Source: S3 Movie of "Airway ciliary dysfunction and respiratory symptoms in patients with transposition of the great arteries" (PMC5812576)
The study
The authors recruit patients with isolated transposition of the great arteries (TGA, a heart defect), collect nasal epithelium by scraping the inferior nasal turbinate, and film the cilia by video-microscopy. A panel blinded to clinical status scores ciliary motion. They also measure nasal nitric oxide, record respiratory symptoms and sequence exomes.

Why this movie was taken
It is one of a set of example recordings of ciliary motion, from a healthy control and from several TGA patients. This one shows nasal epithelium from TGA patient 7235. It is a single greyscale panel with no fluorescent marker described, so grey levels do not report any molecule. The file has 343 frames of 260 by 188 pixels. Frame rate and real duration are not given in the text available, and there is no clock in the frames shown. A white scale bar is at lower right; its length is not stated. The patient's TGA type is not given in the caption, nor whether the sample is the original scrape or re-grown culture.

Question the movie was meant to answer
How do the cilia on this patient's nasal epithelium move, in stroke shape, amplitude and coordination?

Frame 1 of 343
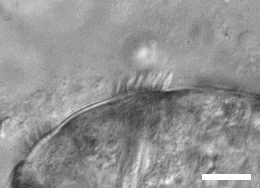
This patient's nasal epithelium is seen edge-on, its curved apical border facing the medium and its granular cell bodies lying beneath. Multiciliated cells carry motile cilia on that border: a tuft stands at the crest and a fainter one on the sloping flank. Along the stretch between them granular material hangs in the medium, separated from a smooth border, so it is probably mucus or debris rather than cilia. Beyond the crest tuft the border looks bare, which could mean non-ciliated cells, cilia lost in scraping, or cilia outside the focal plane.

In healthy airway, each such cell bears a couple of hundred 9+2 cilia. Dynein arms slide the doublet microtubules, and the axoneme turns that sliding into a nearly straight, wide power stroke and a bent recovery stroke. Neighbouring cilia beat slightly out of phase, making metachronal waves that move mucus. Related motile cilia at the embryonic node help set left-right asymmetry, so the study asks whether TGA patients share a ciliary motion defect.

The crest cilia are clearly formed, nearly straight and mostly tilted the same way, so they share an orientation at this instant. That could be one phase of a coordinated beat or a resting posture. Their sharp outlines do not prove immobility, since a short exposure would freeze a beat; stroke, amplitude and coordination need later frames.

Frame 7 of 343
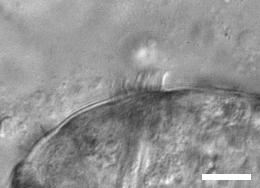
The cilia are motile: the shared tilt in frame 1 was a passing posture or a pause, not a fixed rest position. At the crest, the cilium at the bare-border edge swings its lower shaft back toward the sloping flank while its tip lags, turning a straight, tilted rod into a near-upright one with a hooked tip. The cell border stays put, so this is axonemal bending rather than tissue drift. Dynein-driven sliding probably bends the base first, with the bend then travelling tipward; fluid drag on the tip could add to the hook.

The neighbours shift less evenly. Those in mid-tuft remain partly tilted, while those at the flank end become more upright and then fade, perhaps by leaving the focal plane. This could be a normal phase lag. The flank tuft also rearranges, so at least two ciliated patches are active. The change builds gradually over six frames, but without a frame rate that gives no beat frequency, and a full stroke has not yet been seen.

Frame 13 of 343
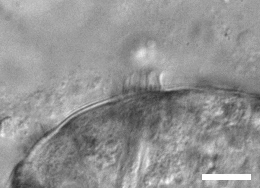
The crest cilia continue the same swing toward the sloping flank and reach its end at about frame 13, with no reversal yet, so this is still one phase of a beat. The cilium at the bare-border edge changes from a near-upright shaft with a hooked tip to a bow: its shaft bulges toward the flank while its tip trails and still points the other way. Curvature now involves most of the shaft, as expected if dynein-driven sliding is spreading beyond the base, although drag would also hold the tip back.

Mid-tuft cilia follow, going from tilted to nearly upright and parallel. They share a direction but are less bent, which fits neighbours at slightly different phases. At the flank end, a kinked cilium blurs out and upright shafts appear, possibly different cilia entering focus.

A bent shaft with a lagging tip suggests recovery, but the opposite stroke is needed to judge this. The out-of-focus body above the tuft shifts slightly flankward with the cilia, by only a few hundredths of a cilium length. It therefore probably feels their motion, by contact or through the fluid, but it is not being carried along.

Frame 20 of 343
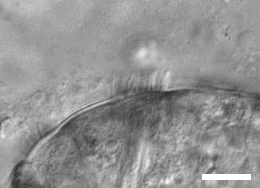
The crest cilia now reverse, giving the first view of the opposite stroke. The cilium at the bare-border edge gradually loses its bow and swings away from the flank, ending as a nearly straight rod about two-thirds of the way back to its frame 1 tilt over the bare border. Probably the dyneins on the opposing side of the axoneme have taken over and the old bend has run out through the tip. A bent swing toward the flank followed by a straighter return fits recovery then power stroke, with the effective direction toward the bare border, though one cycle is thin evidence.

Mid-tuft cilia turn two or three frames later and lean the same way, while those at the flank end change shape out of step before tilting, so coordination is loose or phase-lagged. The flank tuft resolves into splayed, separate shafts.

The edge cilium's visible sweep is only a fraction of its length; the stroke may be small, or partly out of plane. The body above swings back with the tuft toward the bare border, again by a few hundredths of a cilium length, which is rocking and not yet transport.

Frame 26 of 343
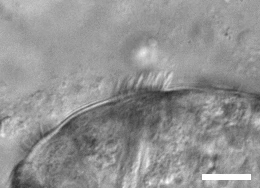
The crest tuft carries on the straight-shafted stroke toward the bare border. The edge cilium covers the last third of its swing, slows, and reaches its turn at about frame 26. Its neighbours change more: mid-tuft cilia go from nearly upright to parallel, tilted rods, and the flank-end cilia, the last to leave their upright posture, tilt too. Tilt therefore seems to spread from the edge toward the flank, against the supposed power stroke. That would be antiplectic metachronism, the usual description for airway, although a study of excised tracheae from six species found waves running with transport instead (PMC8827335). One pass along a short tuft, with cilia drifting in and out of focus, is weak proof either way.

By now the tuft shares one orientation, which strengthens the case for phase-lagged coordination over disorder. The edge cilium has swept a little over a third of its length between turns. A mid-tuft shaft appears to sweep farther, perhaps more than half its length if it is one shaft throughout, so reach is not equally small across the tuft. Flank-tuft shafts regroup separately, and the body above completes its first rocking cycle with no net transport.

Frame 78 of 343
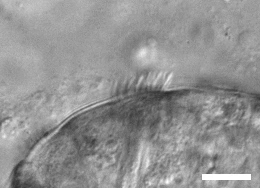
The crest cilia are beating rhythmically: the edge cilium reaches its tilted turn at frames 26, 51 and 76, so this interval holds two beats of about 25 frames, the latest repeating the first. The edge cilium straightens up with a lagging tip, bows, then swings back as a nearly straight rod. That regularity suggests axonemes switching dynein activity steadily between opposing sides. The edge cilium slows at each turn as any smooth oscillation does, without an extra pause, and its two strokes last about as long as each other. Its timing therefore says little about which stroke is the power stroke; the straighter return remains the evidence.

The flank-end cilia again bow slightly after the edge cilium, consistent with phase-lagged coordination within the tuft, though the delay shrinks over these beats. The flank tuft, with shafts visible at frame 26, is now blurred. Its lower cilia beat about every 20 frames and its upper ones more slowly, about every 30, so it does not keep step with the crest.

The edge cilium's tip returns only to about above its base and never clearly leans toward the flank. Its arc therefore looks consistently modest, although out-of-plane bending could hide part of it. The body above rocks once per crest beat and returns to the same place.

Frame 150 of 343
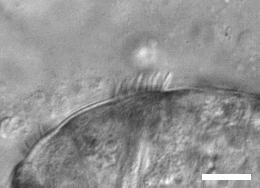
The crest tuft keeps a stable beat: over three more cycles it returns to the same parallel tilt, and the edge cilium repeats its sequence of straightening with a lagging tip, bowing toward the flank, then swinging back as a nearly straight rod. The edge cilium takes about 12 or 13 frames each way, so its speed does not single out a power stroke. A mid-tuft shaft is more telling: it moves flankward for about 15 frames and returns in about eight to ten. A fast, straighter return fits a power stroke toward the bare border.

The edge cilium's tip again sweeps only about a third of its length. Weakened dynein activity or its regulation could restrict bending, but so could a beat plane tilted away from view.

Coordination is changing along the tuft. Mid-tuft shafts still trail the edge, but the flank-end cilia turn every 23 to 24 frames, so they gain on the edge cilium and by now turn about two or three frames ahead of it. The flank tuft, blurred at frame 78, shows separate shafts while the crest holds the same posture; its lower cilia still beat about every 20 frames, so it is not phase-locked to the crest. The body above rocks with the crest but gains no ground.

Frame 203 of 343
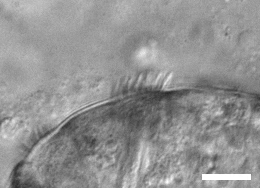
The crest tuft keeps its rhythm at the edge but loses lockstep at its flank end. The edge cilium completes two more beats of about 25 frames with unchanged reach, so its axonemal oscillator is steady. It bends toward the flank and swings back at similar speeds, with no true pause at either turn. A mid-tuft shaft is asymmetric: about 17 frames toward the flank and about eight back, which together with the straighter return supports a power stroke toward the bare border.

Phase order holds only part of the way along. The mid-tuft shaft reaches its flankward turn four to five frames after the edge cilium, then its faster return lets it catch up by the tilted turn. Farther toward the flank, the cilia that had moved ahead of the edge now cross one another, with extra upright and kinked shafts appearing while the edge cilium is mid-swing. They turn about every 22 frames, so they probably beat faster than the edge cilium and are only weakly held by it. A second ciliated cell overlapping there is one possible reason.

The flank tuft splays and fades on its own schedule, its lower cilia beating about every 20 frames, so its phase slides past the crest's. The body above the crest rocks with each beat and shows no net transport.

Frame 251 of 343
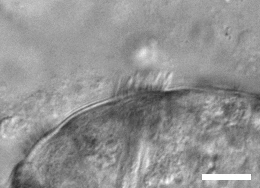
The edge cilium completes two more beats of 25 to 26 frames and returns to nearly the same state, so its rhythm and reach have not declined. The cilia at the far flank end run faster, turning about every 22 frames at first, and remain disordered until about frame 230. After that they turn with each crest beat again, now two or three frames behind the edge cilium instead of ahead. They have thus slipped relative to the edge and not held a fixed lag.

Within the rest of the tuft the delay is clear. The edge cilium bows toward the flank, and a shaft between mid-tuft and the flank end reaches its own kinked bow about eight frames later, when the edge shaft is already swinging back. Roughly a third of a cycle separates these two. Fluid coupling probably links them, and the edge-to-flank direction would be antiplectic if the power stroke points toward the bare border.

The edge cilium still bends but sweeps modestly, so restricted bending or a tilted beat plane both remain possible. The flank tuft becomes hazy at times that only partly match the crest's cycle; its lower cilia still beat every 20 frames, which confirms that the two patches are not locked together. The body above rocks with the crest and shows no net transport.

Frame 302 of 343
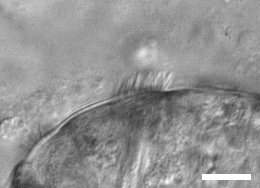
The crest cilia hold the same rhythm and reach through about two more beats, each of 25 to 26 frames at the edge. In the latest, the edge cilium unbends from its tilt, hooks at the tip, bows toward the flank, then returns as a straighter shaft.

A mid-tuft shaft bows six or seven frames after the edge cilium, repeating the earlier lag, and again returns faster, in about ten frames, than it bent. Neighbours in this half of the tuft therefore stay locally coordinated, and steady axonemal dynein switching seems intact. The cilia at the flank end now turn within two or three frames of the edge cilium, trailing it at first and then drawing level, so they are again gaining on it slowly.

The flank tuft fades as the edge cilium begins to bend and has splayed shafts again later, but its lower cilia reach the same posture about every 20 frames, two and a half beats to the crest's two. The resemblance to the crest's cycle is a coincidence of timing, and direct coupling between the patches is unlikely.

The edge cilium still sweeps only modestly. Limited axonemal bending and a beat plane tilted from view remain indistinguishable. The body above rocks with each crest beat and returns, so there is still no transport.

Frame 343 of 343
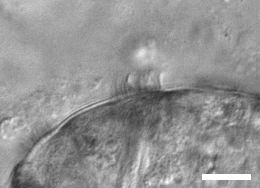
The crest cilia end the recording mid-beat, with rhythm and reach at the edge unchanged across about 13 and a half cycles. The edge cilium swings toward the bare border over about 14 frames, turns at about frame 329, then unbends with a lagging tip and ends bowed. This matches its posture 25 frames earlier, so its axonemal dyneins still switch sides regularly.

In this interval a mid-tuft shaft is still moving flankward as the edge shaft turns, then kinks and bows about six frames later, within the range of its earlier lag. The flank-end cilia have again drawn slightly ahead of the edge cilium, so they share the tuft's motion without a fixed phase. In the flank tuft the lower cilia take about 20 frames per beat and the upper ones about 30 or more, so its splayed and hazy phases slide relative to the crest.

Overall, these cilia are motile and rhythmic, and coordinated over a short stretch, but different patches keep different tempos and the edge cilium's visible sweep is modest. Restricted bending or an oblique beat plane could explain the sweep. The body above rocks with each crest beat yet never travels, so useful clearance is not shown, and one patch cannot link this motion to the heart defect.

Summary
This patient's nasal multiciliated cells bear motile cilia that beat throughout the recording. In each beat, the edge cilium of the crest tuft bends toward the flank with its tip lagging, then swings back as a straighter rod to a tilted turn (frames 1–26). This probably reflects axonemal dyneins alternating between opposing sides, giving recovery and then power strokes.

The kymograph shows 13 full upright phases and a 14th under way at frame 343, one every 25.2 frames on average, with intervals of 24 to 26. Neither rhythm nor reach declines at the edge. Mid-tuft cilia bow two to eight frames after the edge. Cilia at the flank end run slightly faster: they trail the edge at first, lead it by frame 150, cross one another until about frame 230, then trail again. The flank tuft keeps other tempos, about 20 frames in its lower part and about 30 in its upper part. The body above the crest, and granules between the tufts, rock once per crest beat without net travel. Without a frame rate, beat frequency in hertz is unknown.

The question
The movie answers this partly. Coordination is local. Edge and mid-tuft cilia beat at one period in nearly the same direction with an edge-to-flank lag, but that order weakens at the tuft's flank end and does not extend to the flank tuft. In the study's healthy-control recording, by contrast, dense cilia show waves running along a continuous border.

Stroke shape is fairly clear: a bent phase (frames 13 and 343) alternates with a straighter one (frames 1 and 78). At the edge both strokes last about 12 to 13 frames. A mid-tuft shaft takes about 15 to 17 frames toward the flank and eight to ten back for much of the movie, which supports a power stroke toward the bare border.

Amplitude is least certain. The edge tip sweeps a little over a third of a cilium length, while a mid-tuft shaft may sweep more than half if it is one shaft throughout. The control's cilia fold almost flat against the border, so the edge arc looks small beside them, but restricted bending and an oblique beat plane cannot be separated. One patch cannot establish normal or abnormal motion for this patient.

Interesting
1. One short strip of epithelium holds at least four beat periods, about 20, 22–23, 25 and 30 frames. In the zebrafish nose, cilia on one cell beat at a similar frequency and the epithelium is a mosaic of frequency patches (PMC9940908), so these may be separate cells. The periods are secure; the cell boundaries are a guess. Membrane labelling with frequency mapping, in patients and controls, would test whether such patchiness is normal.

2. The edge oscillator is strikingly steady while the flank-end cilia slip past it. Weak fluid coupling between cilia of different natural tempo could cause this, or two overlapping groups could be seen together. The slip is fairly secure; its cause is not. Focal stacks and changing the medium viscosity would separate these.

3. Nearby material rocks with the beat but stays put, and the border beyond the tuft looks bare. The material may be tethered, or the stroke may push back almost as much as forward. Confidence in either is low. Free tracer beads would measure net flow, and acetylated-tubulin staining would show whether cilia were lost there.

